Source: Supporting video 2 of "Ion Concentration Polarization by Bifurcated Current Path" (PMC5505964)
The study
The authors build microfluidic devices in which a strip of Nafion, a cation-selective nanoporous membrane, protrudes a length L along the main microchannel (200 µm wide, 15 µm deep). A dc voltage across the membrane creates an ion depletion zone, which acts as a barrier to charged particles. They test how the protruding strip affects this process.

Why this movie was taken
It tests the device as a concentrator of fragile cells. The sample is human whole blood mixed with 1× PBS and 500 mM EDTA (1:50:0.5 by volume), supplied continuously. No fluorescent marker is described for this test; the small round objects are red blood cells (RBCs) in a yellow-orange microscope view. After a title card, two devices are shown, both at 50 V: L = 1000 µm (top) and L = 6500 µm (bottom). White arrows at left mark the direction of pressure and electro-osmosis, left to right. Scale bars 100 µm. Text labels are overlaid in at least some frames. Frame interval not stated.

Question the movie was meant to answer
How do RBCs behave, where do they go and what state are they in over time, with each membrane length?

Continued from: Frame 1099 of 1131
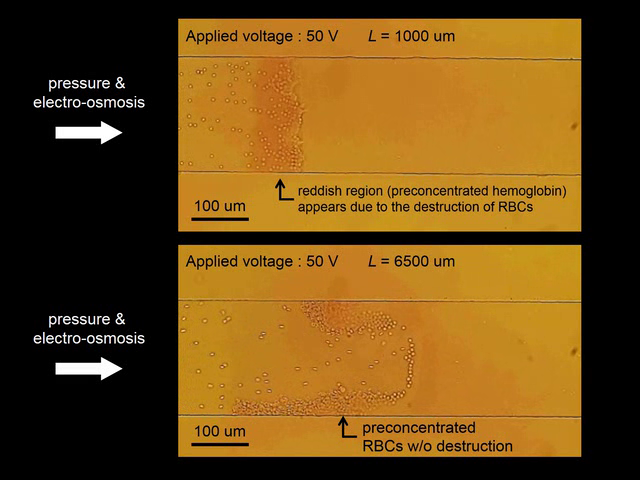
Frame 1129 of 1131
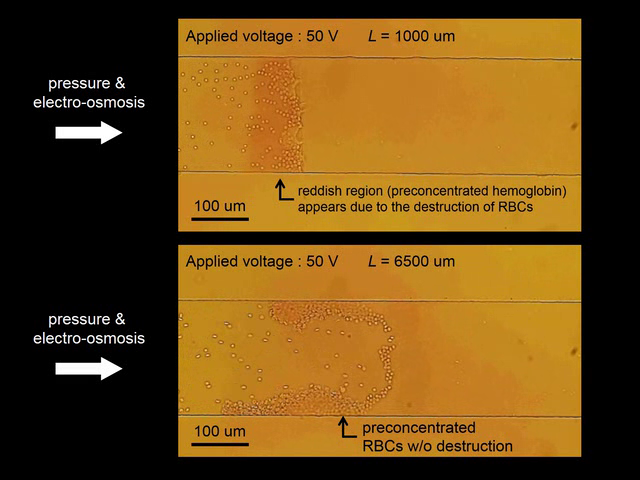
The red cells end the movie in two different states: mostly intact behind a front still moving upstream at L = 6500 µm, and mixed with what is probably their neighbours' spilled haemoglobin at L = 1000 µm.

With the longer strip, the mid-channel front retreats by about 35–40 µm. The upper wall cluster now extends fastest upstream, by about 55 µm against 20 µm for the lower, so the lower side's earlier lead was temporary. The upper strand rejoins the chain, which thickens to two or three refractile cells in places, showing that trapped cells stay mobile. Some reddish core remains in the clusters, but no pool trails behind them. The front is still only about 1.2 mm from its closed end, so what happens at this strip's tip stays untested.

With the shorter strip, the membrane-side edge stays pinned and the tinted zone is about 80–85 µm deep. Cells keep entering, none clearly crosses, and some line up in short files within the tint, perhaps because the field polarises them. Outlined cells become slightly more numerous but no denser, and wide spaces between them are as reddish as before. This fits lysis removing some cells while haemoglobin stays, though at what rate cannot be counted. Pale outlines and wisps at the tip-side edge may be ghosts; rupture itself was never resolved.

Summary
Flow carries negatively charged red cells over a Nafion strip lying along the channel, which depletes salt at 50 V. The depleted zone turns them back, probably through its amplified field, and they gather at its edge. Frame interval is unstated, so times are frame numbers, with some held images. Cells start dispersed (121). In both devices the front forms at the channel's closed end, retreats upstream over the strip (262–310), and looks intact in the still (394).

At L = 1000 µm, the front retreats faster by 451, when its membrane-side cells already look pale. It stops at the strip's tip, about 1 mm from the closed end; the pale cells vanish on arrival and smeared arcs remain (by 592). A reddish zone thickens there, from about 50 µm (760) to 80–85 µm (1129), probably as cells lyse and haemoglobin accumulates.

At L = 6500 µm, the front keeps retreating, with one near-stall by 958, yet ends only about 1.2 mm from the closed end, far short of its tip. Its chain repeatedly breaks and rejoins while cells pile up near both walls, mostly sharp and refractile. No intact cell clearly crosses either barrier.

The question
The movie answers this partly. Where cells go is clear: both lengths stop and concentrate them above the membrane; the short strip finally pins them at its tip, while the long strip's front is still moving over the Nafion at the end (262–394, 592, 760, 1129). Their state is less certain. Up to 394, both bands look intact. Afterwards, fading cells, smeared edges and a reddish pool around separated cells make lysis probable at L = 1000 µm (451–1129). At L = 6500 µm, cells stay outlined without a trailing pool, so gross lysis is not evident. The comparison is really between a front stopped at a tip and one still travelling: length may protect cells by keeping the tip out of reach. No rupture was resolved, haemoglobin and field were not measured, and one run per length cannot establish causation.

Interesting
1. Suspected damage peaks as the front reaches the tip, but paling begins while it is still moving (451) and the ordered array disappears on arrival (by 592). Tip field, low salt or exposure time could be responsible; the timing is fairly clear, the cause is not. Electroporated red cells do lose refractility as haemoglobin leaves [PMC10097772]. Tracking calcein-loaded cells with a membrane-impermeant dye, at varied voltages and holding times, and running the long strip until its front reaches the tip, would separate these.

2. The reddish zone extends upstream among intact, widely spaced cells (811, 958, 1129). Its area more than doubles from 760 to 1129 while outlined cells per area fall by about a quarter, so packing alone does not explain it. Haemoglobin may be held by its own charge, or spread by recirculation and diffusion. I am fairly confident that the tint is haemoglobin. Absorbance imaging near 415 nm, purified haemoglobin without cells and varied pH would test this.

3. Long-strip cells collect near walls, while the chain breaks and rejoins without obvious clumping (760–1129). Weak adhesion and recirculation could explain this; mobility is clear, the mechanism speculative. Tracer beads would map flow; desialylated cells would test surface charge, and washed cells or added fibrinogen would test adhesion.

